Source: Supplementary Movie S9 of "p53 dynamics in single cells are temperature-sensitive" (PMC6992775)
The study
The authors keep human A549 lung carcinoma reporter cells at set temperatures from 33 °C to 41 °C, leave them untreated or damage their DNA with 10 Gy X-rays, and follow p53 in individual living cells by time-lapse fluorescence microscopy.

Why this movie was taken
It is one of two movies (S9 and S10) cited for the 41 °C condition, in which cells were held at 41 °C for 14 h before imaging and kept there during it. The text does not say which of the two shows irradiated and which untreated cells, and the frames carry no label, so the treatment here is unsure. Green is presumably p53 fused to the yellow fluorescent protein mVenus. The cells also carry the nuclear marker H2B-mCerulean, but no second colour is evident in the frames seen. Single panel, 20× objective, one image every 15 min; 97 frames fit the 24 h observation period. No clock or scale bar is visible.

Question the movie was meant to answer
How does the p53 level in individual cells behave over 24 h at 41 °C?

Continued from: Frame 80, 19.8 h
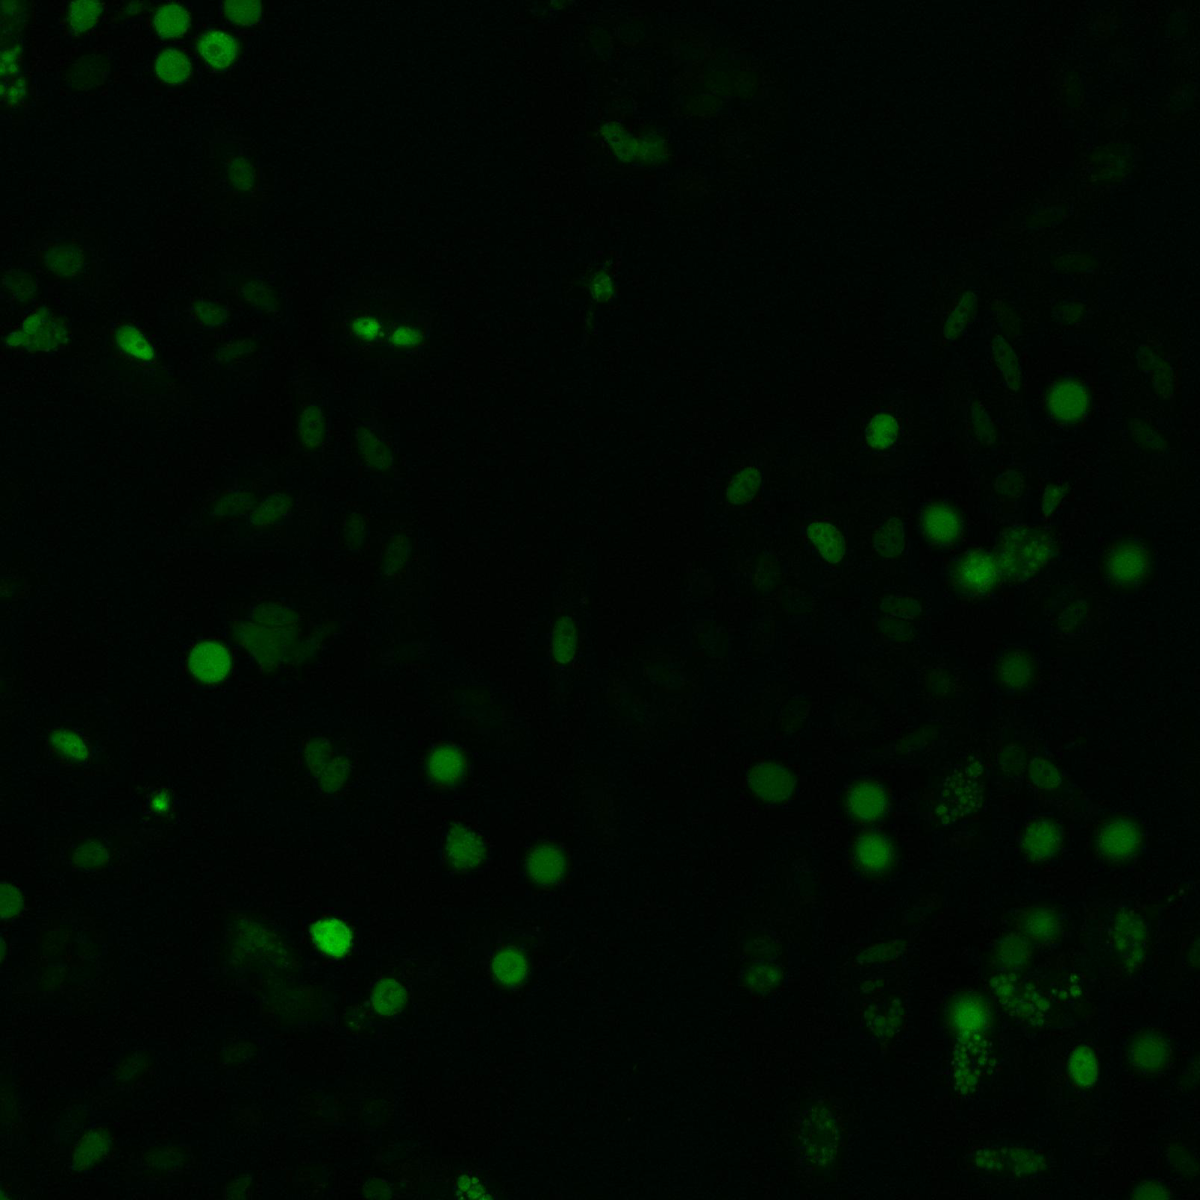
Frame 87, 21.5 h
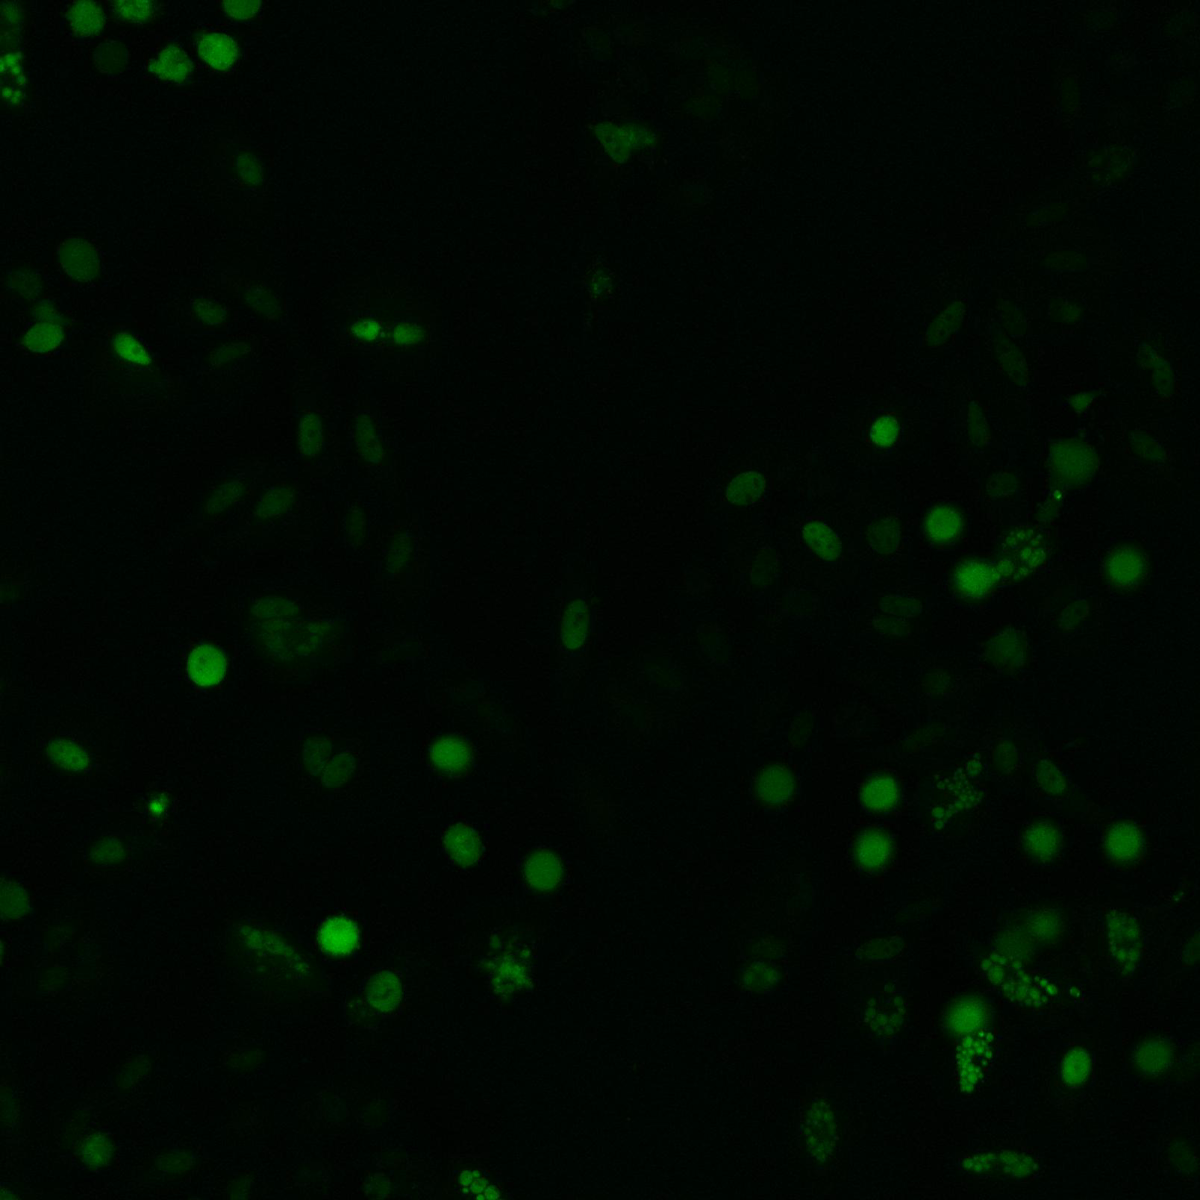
Cells that slipped out of mitosis are still rebuilding p53 compartments. In the left-hand group, the angular sheet that collapsed near 19.0 h spreads and by 21.5 h holds distinct bright grains, roughly two hours after exit. In the right-hand island, the granular cell's grains become fewer, larger and rounder, as growing micronuclei would.

Exit continues. A lower-left sphere roughens at 20.0 h and bursts into radiating lobes and specks by 21.5 h. On the right, a dim sphere becomes an angular patch by 21.2 h and another spreads between 21.0 and 21.5 h. But two spheres that were ragged at 19.8 h smooth and stay round, so I was too quick to treat raggedness as the start of exit; cortical blebbing can be reversible.

Entry also persists: p53 evenly fills an enlarged cell at the upper left by 21.0 h. The compact cell with processes near the centre fades to fine specks, probably dying. The fall in interphase p53 is levelling off: losses and gains now balance across nuclei, most of them well below their own earlier peak.

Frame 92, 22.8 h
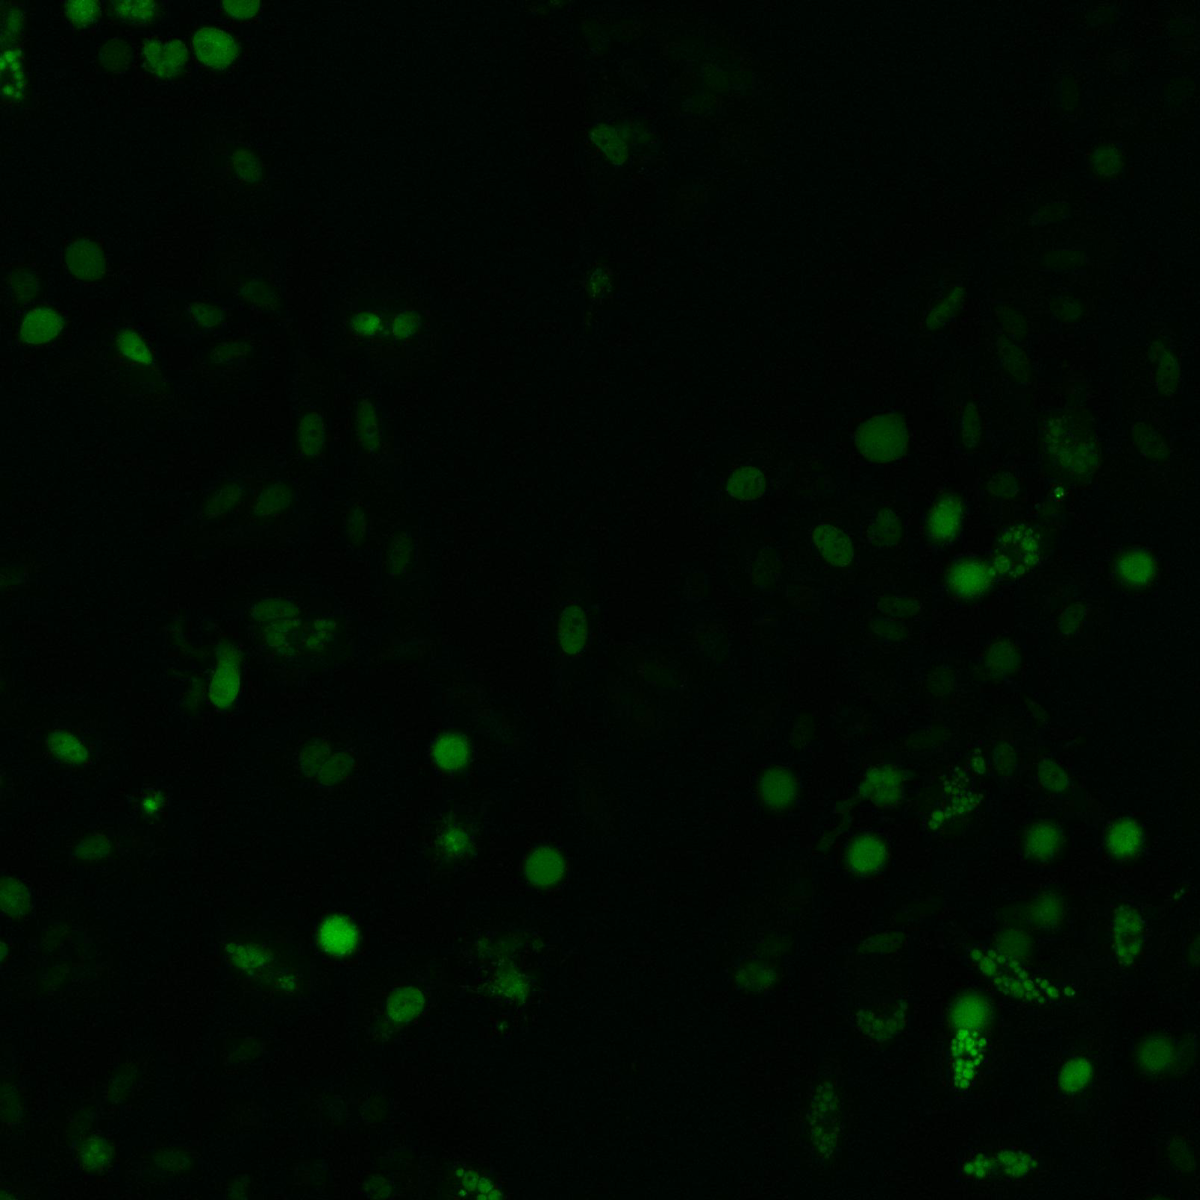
Slippage out of mitosis keeps claiming arrested cells, and the exit itself is fast. The left-hand sphere, about 4.5 h after entry, is smooth through 21.8 h, throws out projections by 22.0 h, and by 22.8 h is a compact, elongated body with faint curved sheets around it, with no sign of two daughters. A sphere in the lower right-hand island goes ragged by 22.0 h and becomes a lobed body with a trailing process.

On the right, the broad dim cell turns granular by 22.8 h, within about 1.5 h of flattening. That again fits p53 import into newly enclosed micronuclei.

Another roughened cell instead shrinks to a faint core with a spiky halo, so death is at least as likely there. A dim, mottled p53 patch at the upper right contracts between 22.5 and 22.8 h into a smaller, brighter round body. Cells entering mitosis here first become broader and dimmer, so this is more likely an abnormal nucleus or micronucleated cell collapsing, though rounding for mitosis is possible.

Entry continues: p53 leaves a very bright nucleus between 22.2 and 22.5 h and fills its enlarged cell, still not rounded. Most other interphase nuclei hold a level that is low compared with their own peak.

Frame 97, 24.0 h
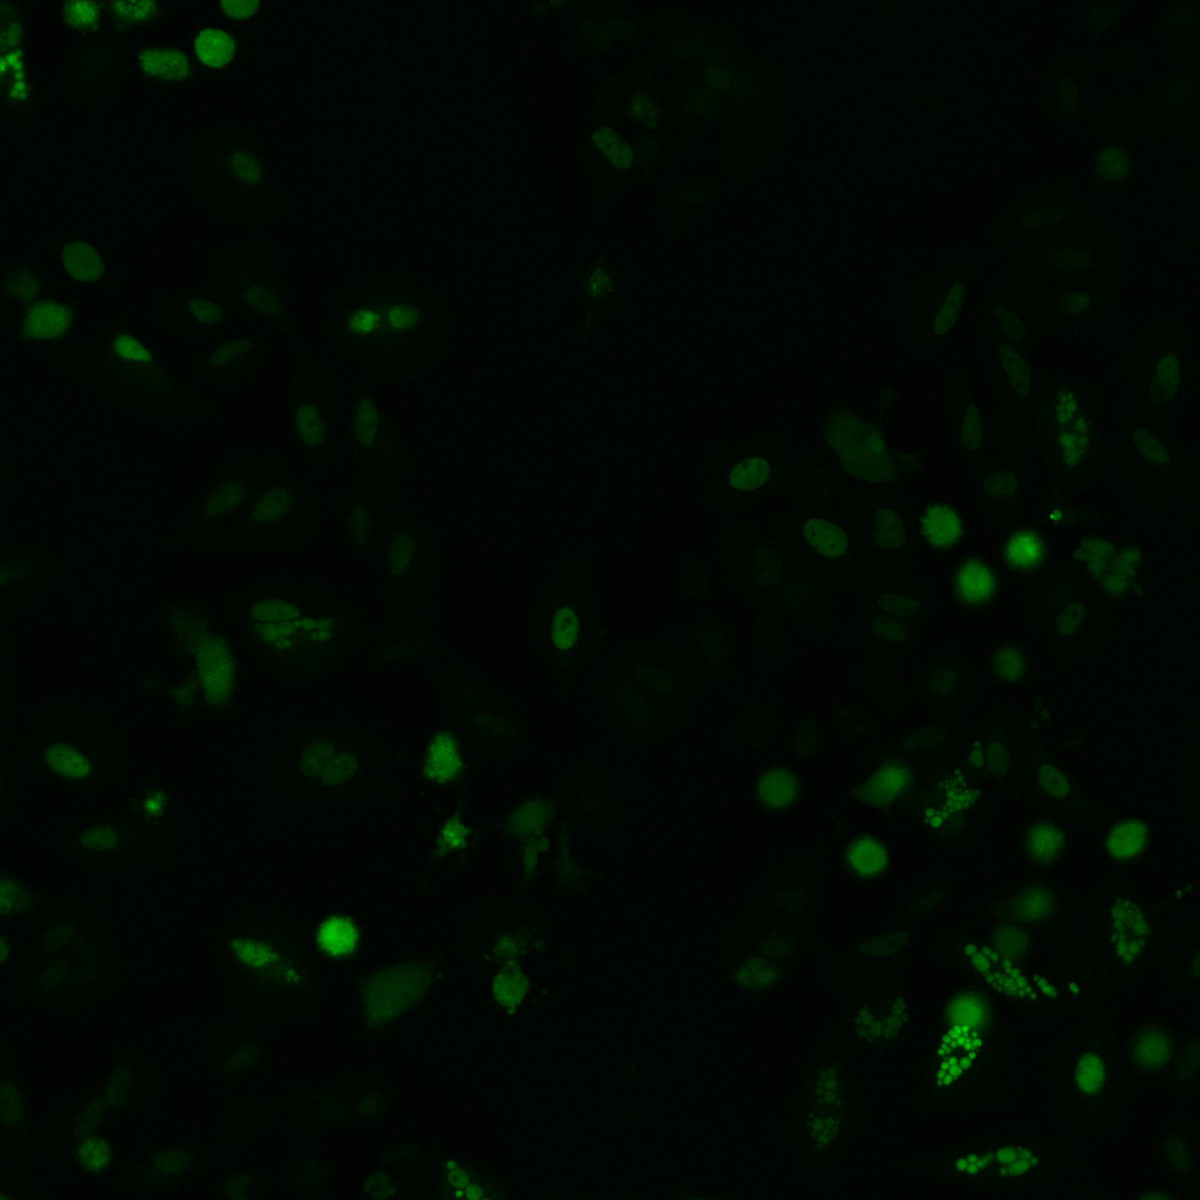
Mitotic slippage continues to the end, but rebuilding micronuclei is not always the last stage. In the right-hand island, one cell full of large p53 grains draws in by 23.2 h and is a compact, very bright ball from 23.5 h. Death after slippage is my first guess; a second mitotic entry is possible.

Three other cells leave mitosis without clear division. One sphere spreads from 23.0 h into a lobed patch; a broad, smooth cell throws out projections at 23.8 h, little more than an hour after p53 flooded it, and is a dim sheet by 24.0 h; the sphere near the centre bursts at 23.8 h. A fourth roughens, then rounds again, so blebbing alone does not commit a cell to exit. The recently granular right-hand cell now holds fewer, larger grains, supporting micronuclear growth.

Entry persists: p53 floods a lower-left cell between 23.8 and 24.0 h. Interphase nuclei that never entered mitosis finish level but typically at about 60% of their own peak, so many have completed one broad rise and fall, each on its own timetable, while a few are still high or rising. The absence of a shared pulse and the continuing entry lean toward untreated cells but do not prove it.

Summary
P53 is made continuously and destroyed through MDM2, which p53 itself induces. ATM activated by DNA breaks weakens that destruction. Here presumed p53-mVenus starts low and uneven (0.0 h), then climbs from the first frames, about 1.7-fold in the typical nucleus between 1.0 and 3.8 h, probably through slower destruction, although improving focus adds to the rise. It keeps rising more slowly to about 7 h. There is no lasting plateau. Of 27 nuclei followed in interphase throughout, half peaked between about 7.6 and 13.5 h, and they ended at a median 0.58 of their own peak. Bleaching alone cannot explain this, because some nuclei and long-lived spheres keep or gain signal in the same frames.

Meanwhile cells keep entering mitosis: p53 floods the cell, usually within about 15 minutes, as the nuclear envelope breaks down. At least two probably divide (0.8–1.8 h and 4.5 h), but more than thirty stay round for 4 h or longer, the longest for over 10 h, as a spindle checkpoint held on by heat-damaged spindles would predict. Smooth round cells number about 18 at once at 14–16 h and about 10 by the end. From 7.5 h, and mainly after 12 h, cells bleb, spread and gather p53 in many grains, probably micronuclei after slippage. Others shrink and probably die.

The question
The movie largely answers this. p53 in individual interphase cells rises over the first 5–10 h, and in most it then falls over many hours: one broad, unsynchronised pulse of very different size between neighbours. A few stay high or rise late, and only about three of the 27 show a second rise. Compare the 0.0, 7.2, 13.2, 18.2 and 24.0 h frames. Abrupt changes around mitosis mostly reflect dilution, rounding and re-import, but the total p53 signal of two isolated arrested spheres also rose by about a third to a half. As brighter nuclei often enter mitosis, the remaining interphase cells are a biased sample.

Treatment remains unknown. In the other 41 °C movie (S10) p53 climbs faster and higher and fewer cells round up (about 6 at once), so if one of the two was irradiated, S10 is the likelier. p53 was still low after 14 h of heat, so whatever lifts it probably acts near the start of imaging.

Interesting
First, cells enter mitosis but rarely divide. In movies from other temperature conditions (S1 and S7, unlabelled) rounding rarely lasts beyond 1–2 h, the longest 3.5 h, which makes heat the likely cause of the delay. In other work, most MGC-803 and MCF-7 cells heat-shocked during mitosis slipped out of it [PMC6721694]. I am fairly sure of the delay, not of its mechanism, and some spheres may be dead. Imaging tubulin, centrosomes and H2B at 37 and 41 °C, with and without an MPS1 inhibitor, would test it.

Second, cells leaving mitosis gather p53 into many grains that enlarge, such as those in the lower right-hand island at 18.2 and 24.0 h. Micronuclei are likely; p53 aggregates are possible. H2B and lamin imaging would decide. Long mitosis could itself spare p53, because MDM2 runs down [PMC11821534] and 53BP1–USP28 is engaged [PMC4946878]; depleting USP28, or PIDD1 for extra centrosomes, could test this.

Third, cells with bright nuclear p53 still enter mitosis (17.2–18.2 h). The p53 may be poorly active, perhaps misfolded by heat, or its p21 response too weak. I am confident of the entry, but only guessing why. A p21 reporter, p53-target RNA and conformation-specific antibodies would test this.

